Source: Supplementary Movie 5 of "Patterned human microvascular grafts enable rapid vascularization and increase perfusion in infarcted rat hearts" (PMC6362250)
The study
The authors mould microchannel networks in collagen gel and line them with endothelial cells derived from human embryonic stem cells (RUES2). They study these microvessels in culture under flow, and implant related constructs on injured rat hearts.

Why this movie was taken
It belongs to the tests of how human blood interacts with the engineered vessels in culture. Donor blood in citrate, with its platelets labelled, was perfused from the inlet through live microvessels cultured for 4 days. Green is a FITC-conjugated antibody to CD41a, a platelet marker. The lining cells carry tdTomato (red), which is not displayed here. Single panel, wide-field fluorescence time series; the methods give 10x magnification, and Movie 6 is a closer view. The in vitro pattern was a 3 × 3 grid with 100 µm feature height. Perfusions lasted about 15 to 30 min; this clip's frame interval and scale are not given. The movie description mentions no activating drug, so the vessels are probably untreated, but this is not stated.

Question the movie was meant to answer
How do labelled platelets behave in these vessels during blood perfusion, and where are they found?

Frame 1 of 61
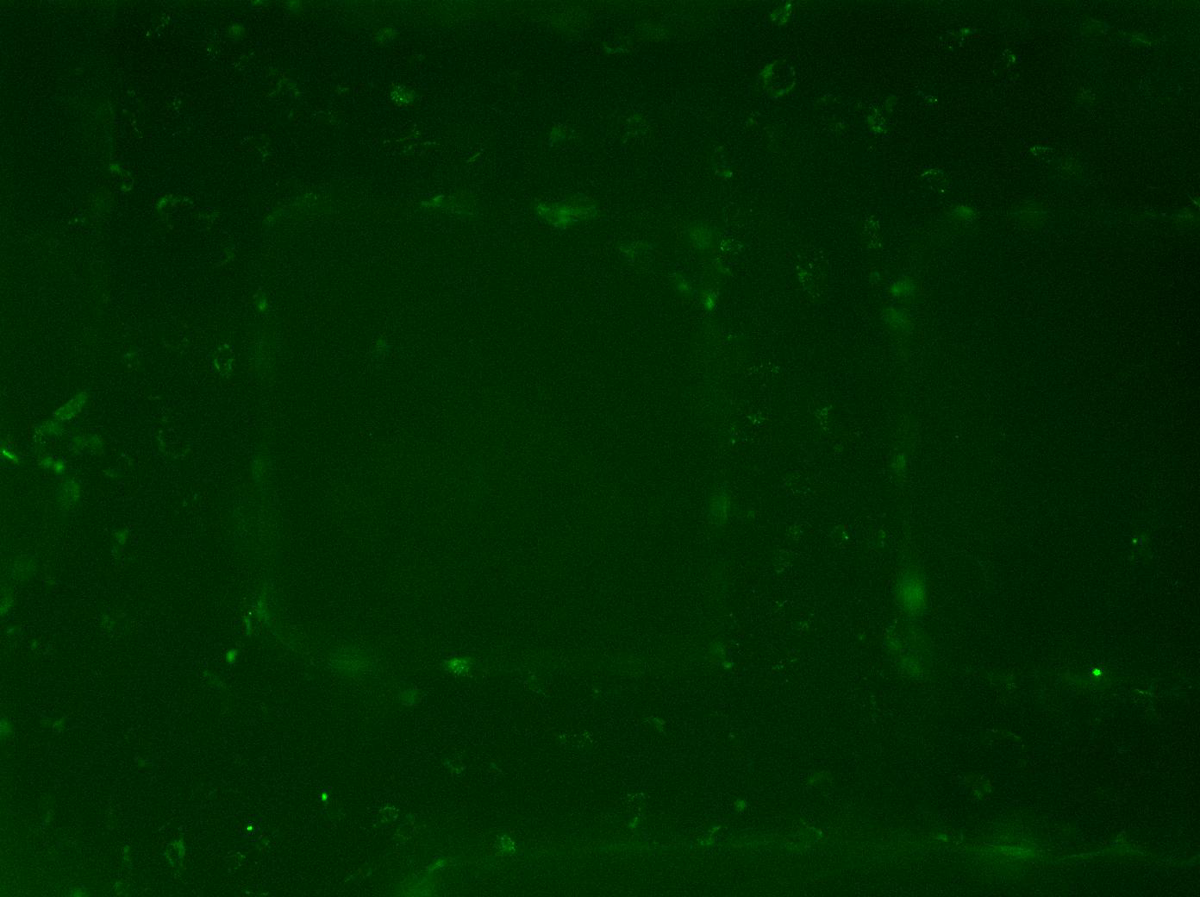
The vessel network here is a moulded grid of channels in collagen, lined by human stem cell-derived endothelium; the square blocks between branches are the collagen posts. Endothelium normally keeps platelets quiet by releasing nitric oxide and prostacyclin, degrading ADP, and hiding the matrix beneath. Where that cover fails, platelets bind exposed collagen directly, or through von Willebrand factor, and recruit more platelets through the integrin αIIbβ3. CD41a is the αIIb part of that integrin and is present on resting platelets too, so the label shows where platelets are, not whether they are activated. Citrate binds calcium, which blunts coagulation and weakens aggregation, so thrombin-driven clotting should contribute little.

At this point the network holds few objects that could be platelets: only a handful of compact, bright points, and no streaks or stream of labelled cells fill the lumens. Most signal is faint, granular, cell-sized patches and rings scattered over the channel floors and along the post edges. These are probably endothelial cells, seen by autofluorescence around their nuclei or by antibody they have bound or taken up, though some could carry early-adhering platelets. A diffuse haze makes the lumens nearly as bright as the central post, as expected if they hold mostly clear fluid rather than light-absorbing red cells. The system therefore looks close to its baseline, with little blood in view; a single frame cannot show whether flow has begun.

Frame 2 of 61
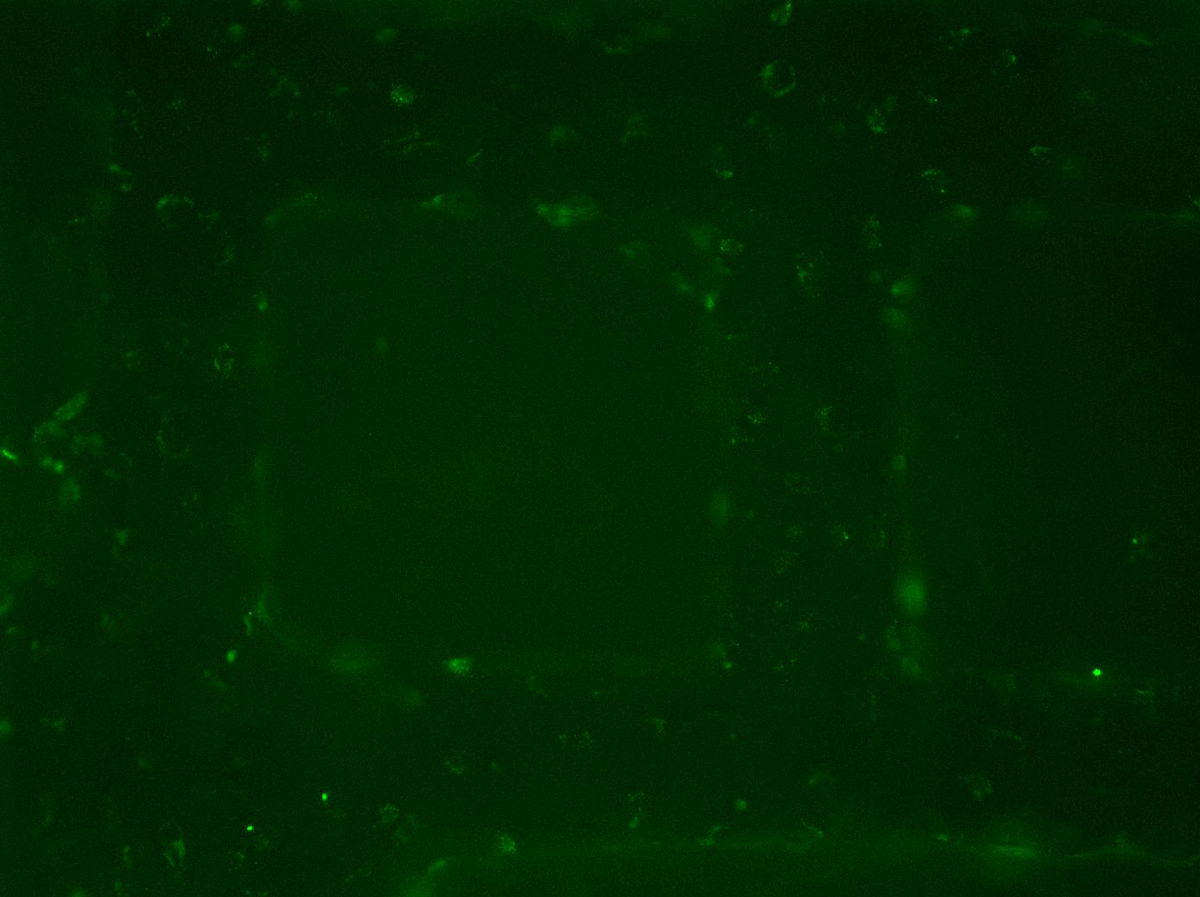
Blood is probably just reaching this part of the network. The diffuse haze dims by about a tenth in the junction below and left of the central post, while elsewhere it hardly changes. Red cells absorb and scatter light, so a front of blood entering from that side, perhaps pushing fluorescent fluid ahead of it, would dim that corner first. The change is small, and only the next frames can say whether it spreads.

The vessel wall has not visibly gained platelets over this interval. The few compact bright points in the lower channels, and the one near the right-hand post, hold exactly the same positions, so they are attached or lodged rather than carried in the stream. They could be single adherent platelets or small clumps, or antibody aggregates, since CD41a signal alone cannot tell these apart here. The granular patches and rings also keep their positions and shapes, which fits the earlier reading that most belong to the endothelial layer.

No distinct streaks of labelled cells cross the lumens. Stillness at the wall therefore cannot yet be credited to a protective endothelium, because its exposure to platelets has barely begun.

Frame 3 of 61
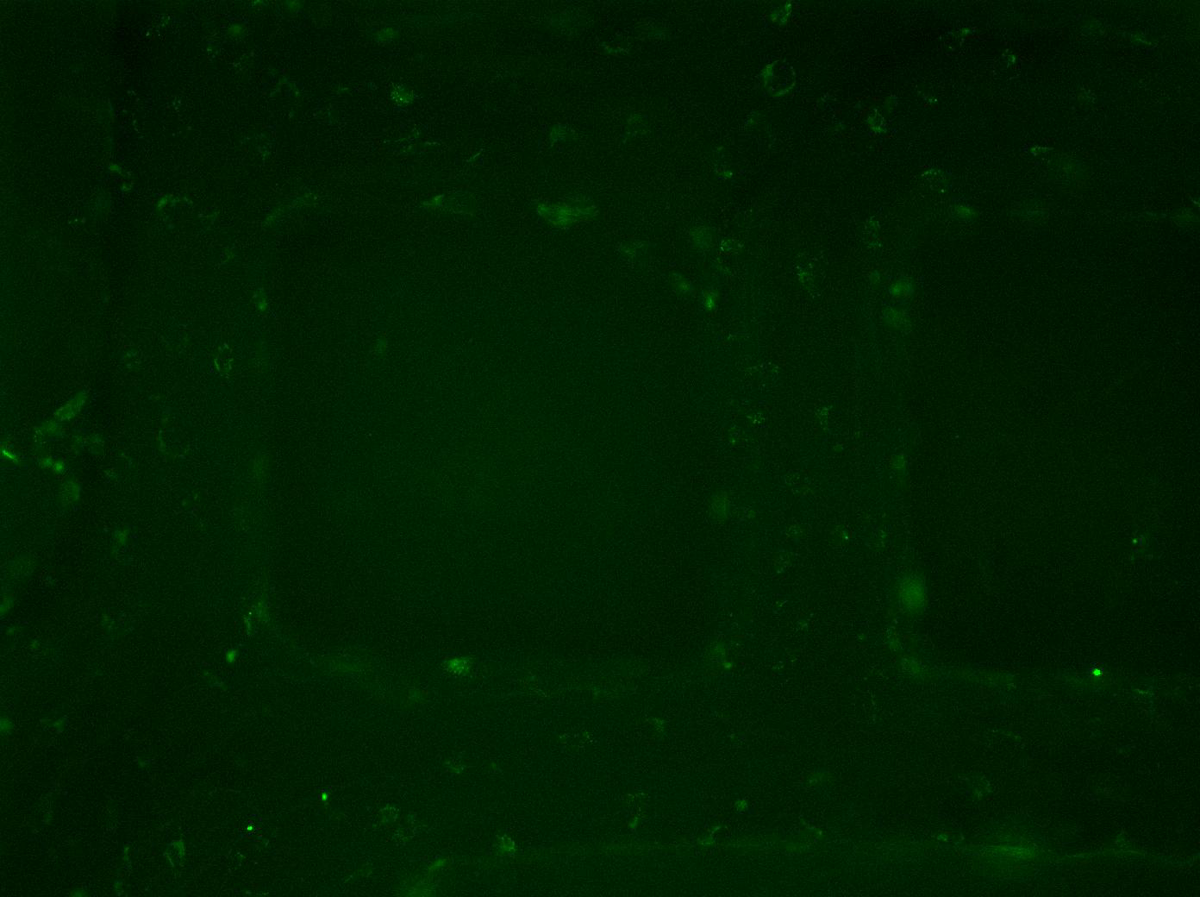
Blood is now spreading through the whole network in view. The haze drops by about a quarter everywhere in one frame, and by almost half in the junction below and left of the central post, where it had started to fade. The granular endothelial patches lose almost none of their contrast, so the lamp or focus has not simply changed. Red cells filling the lumens and replacing clear, faintly fluorescent fluid would do this, and the pattern suggests that blood came in from that junction. The posts dim too, probably because wide-field imaging collects scattered light from the channels around them.

The first labelled platelets probably come with it. Faint lengthwise streaks run beside the right-hand post's left wall, slanting ones cross the lower left junction, and a diffuse band follows the right-hand post's lower edge. Platelets carried through one exposure would blur into such lines. No single platelet can be followed, so speed remains unknown.

The endothelial surface has gained no clear platelet deposit. The bright points, including the one beside that same post edge, have neither moved nor grown.

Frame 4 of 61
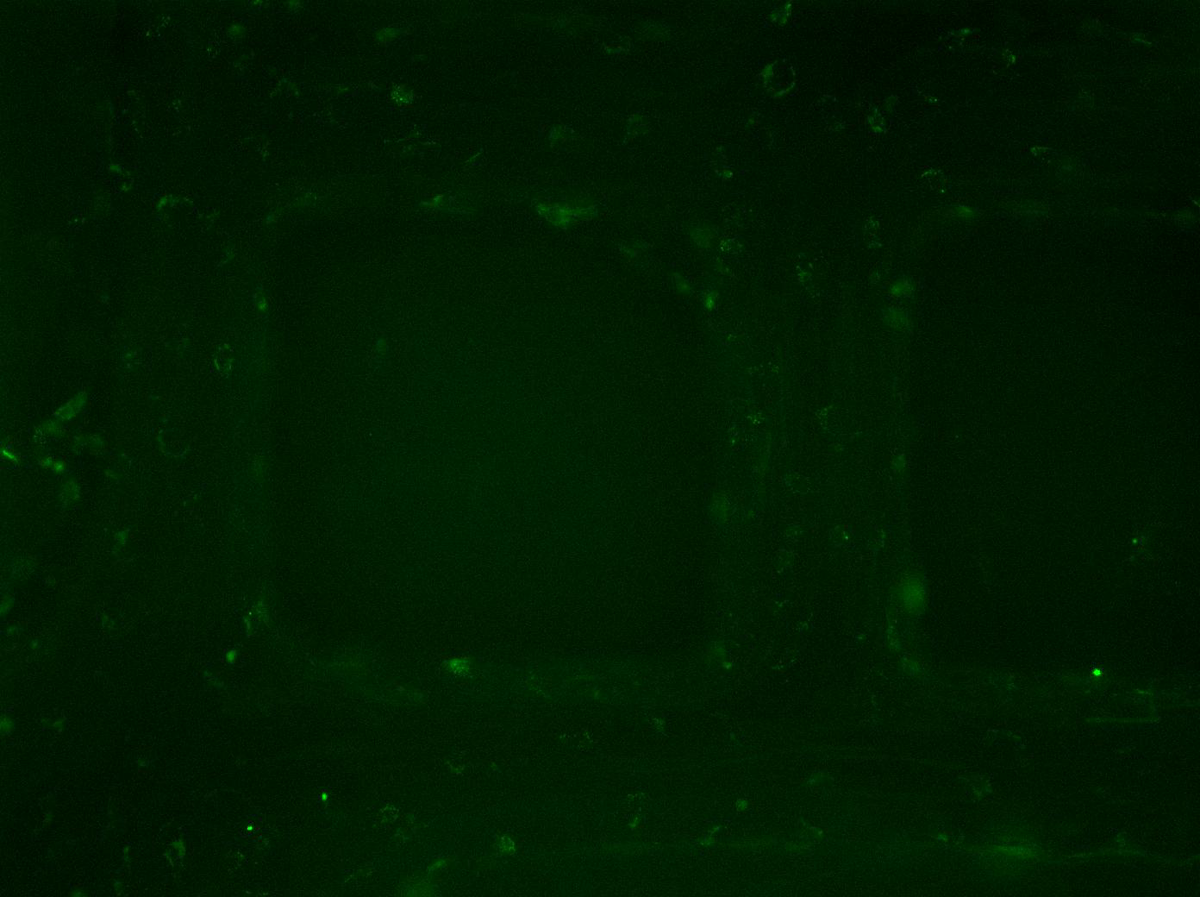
Labelled platelets are now probably moving through both sets of branches. Faint streaks run lengthwise in the channel between the two posts, and others run along the channel beneath them, including a short, sharper line just below the right-hand post. Each streak follows its own branch's axis, as expected if platelets travel with the local flow and blur during one exposure. The sharper line has an odd right-angled end that a smoothly carried platelet would not trace, so it may be partly a compression effect. Streaks alone do not give flow direction, and speed cannot be calculated without exposure time and scale.

The band along the right-hand post's lower edge has largely faded, so it was transient signal, not a platelet layer building on the wall. The bright point beside that edge stays fixed and has gathered no visible cluster. The endothelium therefore shows no new lasting deposit, but its exposure to blood is still brief and apparently sparse, too little to call it non-adhesive.

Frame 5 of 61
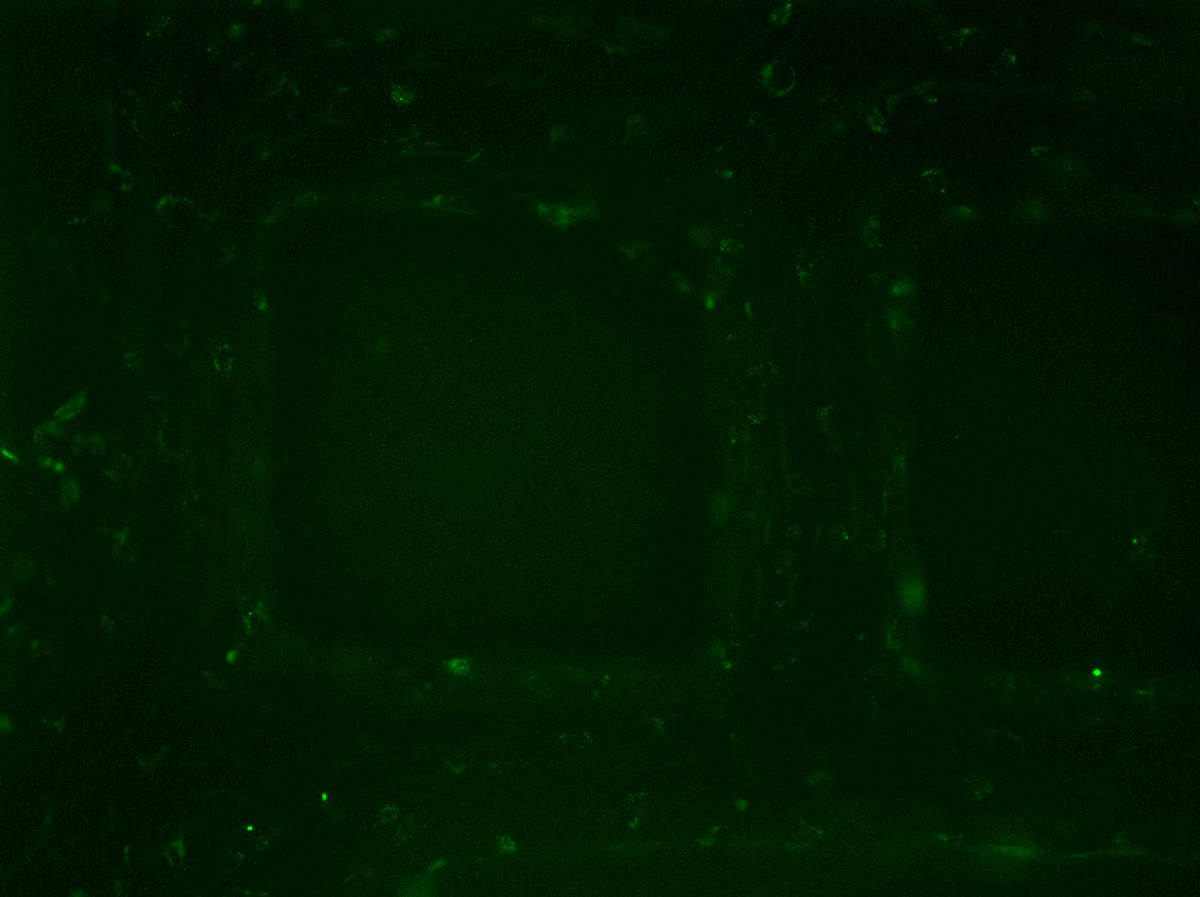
Labelled platelets are now travelling through more of the network, which strengthens the case that blood is flowing. Several thin, parallel streaks run lengthwise in the branch between the two posts, spread across its width rather than confined to the walls. Fainter arcs bend around the central post's upper left corner and through the junction above the right-hand post, as expected where the stream divides or turns between branches. The sharp line below the right-hand post has gone, so whatever its origin, it was not a lasting deposit.

A short, elongated spot has appeared beside the central post's upper right corner. It could be a platelet or small clump moving slowly near the surface, where flow is slowest, or one that has just attached; only its persistence will tell. Elsewhere the fixed points and granular patches have not visibly grown, so most platelets in view are apparently passing without collecting on the endothelium.

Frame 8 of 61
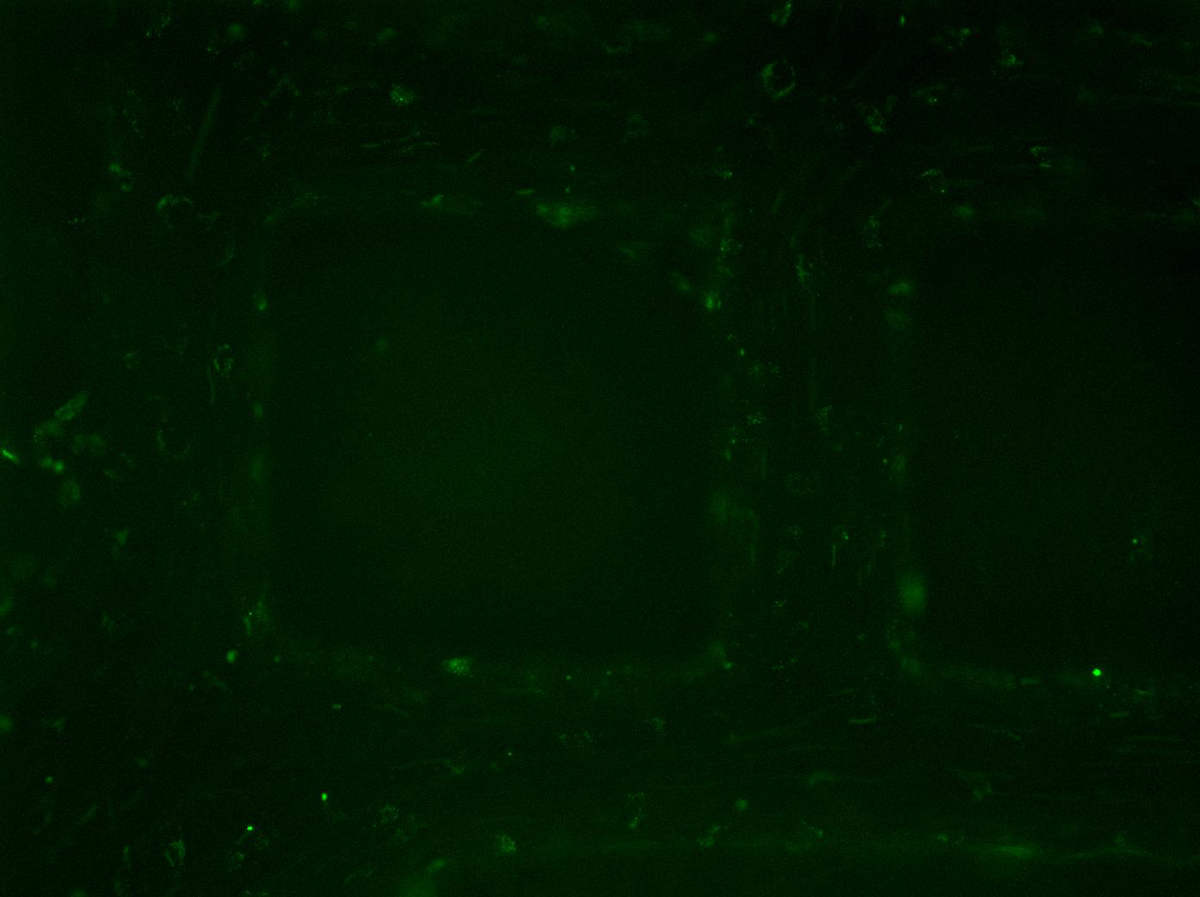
Labelled platelets are now passing through more branches in greater numbers, so blood is probably perfusing most of this part of the network. Streaks run along the channels above and below the right-hand post, line the branch between the posts, and curve through the junction above it. Fainter ones mark the branch left of the central post. Long streaks beside short dashes and dots suggest a range of speeds, as expected when flow slows toward the wall, though depth and focus also affect how each platelet looks.

The elongated spot near the central post's upper right corner soon disappeared, so it had not attached lastingly. A new compact point beside the right-hand post's left wall shifted slightly downstream or upstream, then held nearly still. It may be a platelet slowing in a near-wall layer or beginning to adhere, and longer persistence must decide. A few other points dot the post edges, but no cluster is growing; the older granular patches look unchanged.

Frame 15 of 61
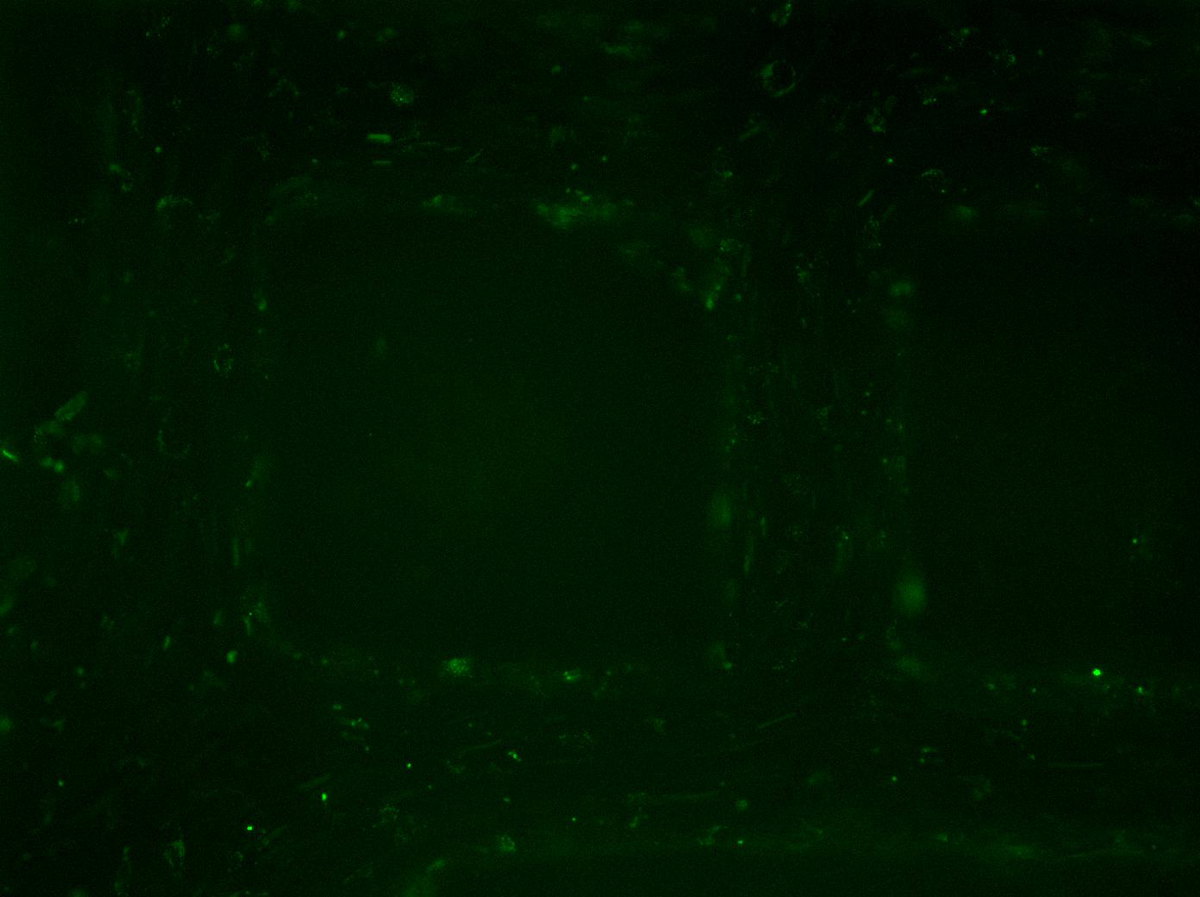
Platelets are now arriving at the vessel walls more often, and many travel there slowly enough to register as dots or short dashes rather than long streaks. Beside the granular patch on the central post's upper edge, what looks like a pair of platelets advances in similar small steps from left to right past a fixed point. If it is the same pair, flow in this upper branch runs toward the right-hand post. They may be drifting in the slow near-wall layer or rolling on brief von Willebrand factor bonds; the frame interval is too uncertain to separate these.

Lasting attachment has begun. The point on the right-hand post's left wall has not moved since it settled, and about twenty to thirty more points across the view now hold their places over successive frames than at the start of this interval. Most are in the lower channel beneath the central post and in the upper channel above it. They remain single and scattered, with no visible clump growing on them, so most platelets are still passing. Inhibition by the endothelium and citrate's calcium binding could both limit recruitment.

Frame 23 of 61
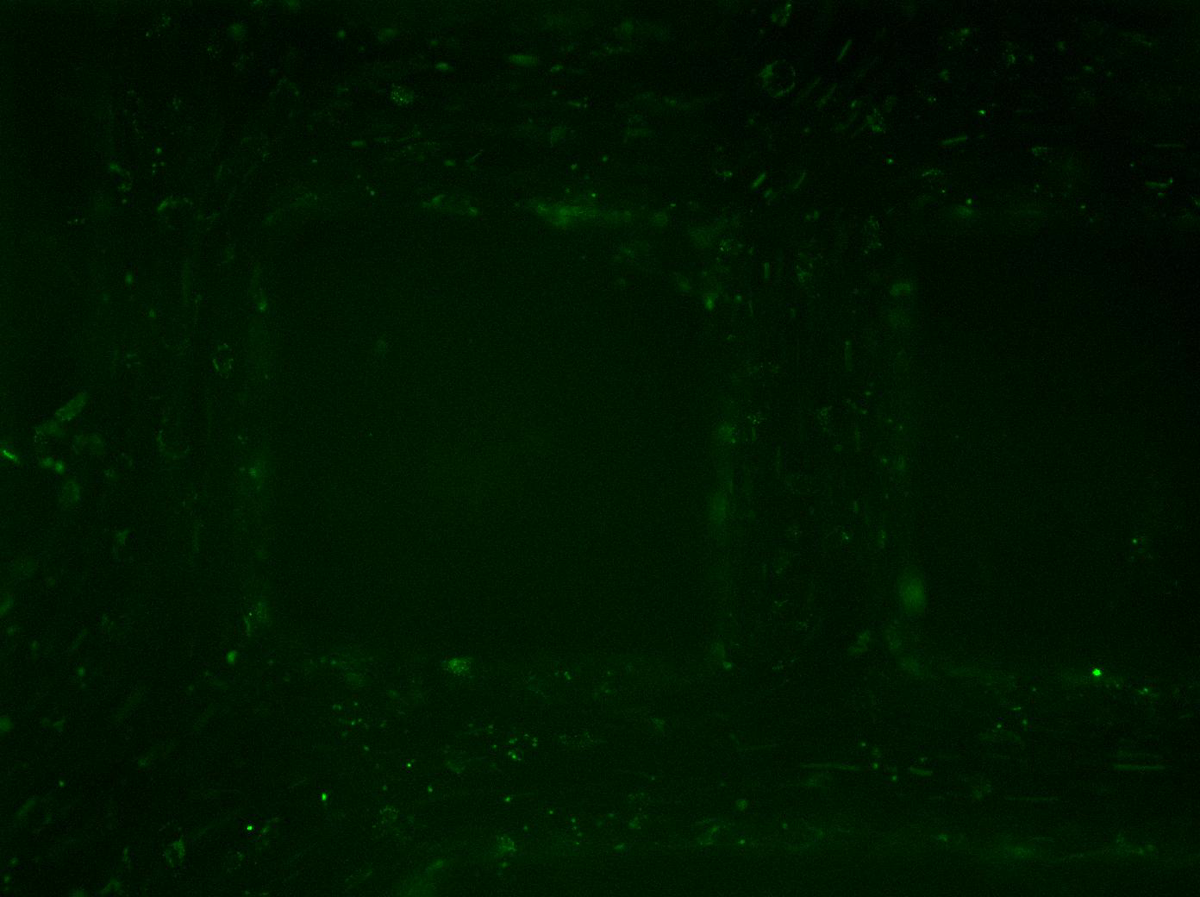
Blood is clearly flowing through the branch between the posts, from the lower channel toward the upper junction. One bright platelet, or small clump, travels up the central post's right wall in nearly equal steps before joining the junction. Such even progress suggests drift in slow near-wall fluid; repeated wall bonds would usually make it stop and start. In the upper branch, successive dashes also advance toward the right-hand post, supporting the earlier direction. The two streams apparently meet at the junction, where streaks lean up and to the right, so platelets leave along the combined flow.

The walls keep gaining bound platelets, roughly five more lasting points per frame across the view. The largest gain is on the lower channel floor beneath the central post, and a small scatter now also holds in the junction above and left of that post. Almost every point bound at the start of the interval is still there, so attachment is close to irreversible on this time scale. Small gaps in the endothelium or exposed von Willebrand factor could be capturing them. The points remain dispersed and the walls carry no growing thrombus, so adhesion has not yet led to visible large-scale recruitment.

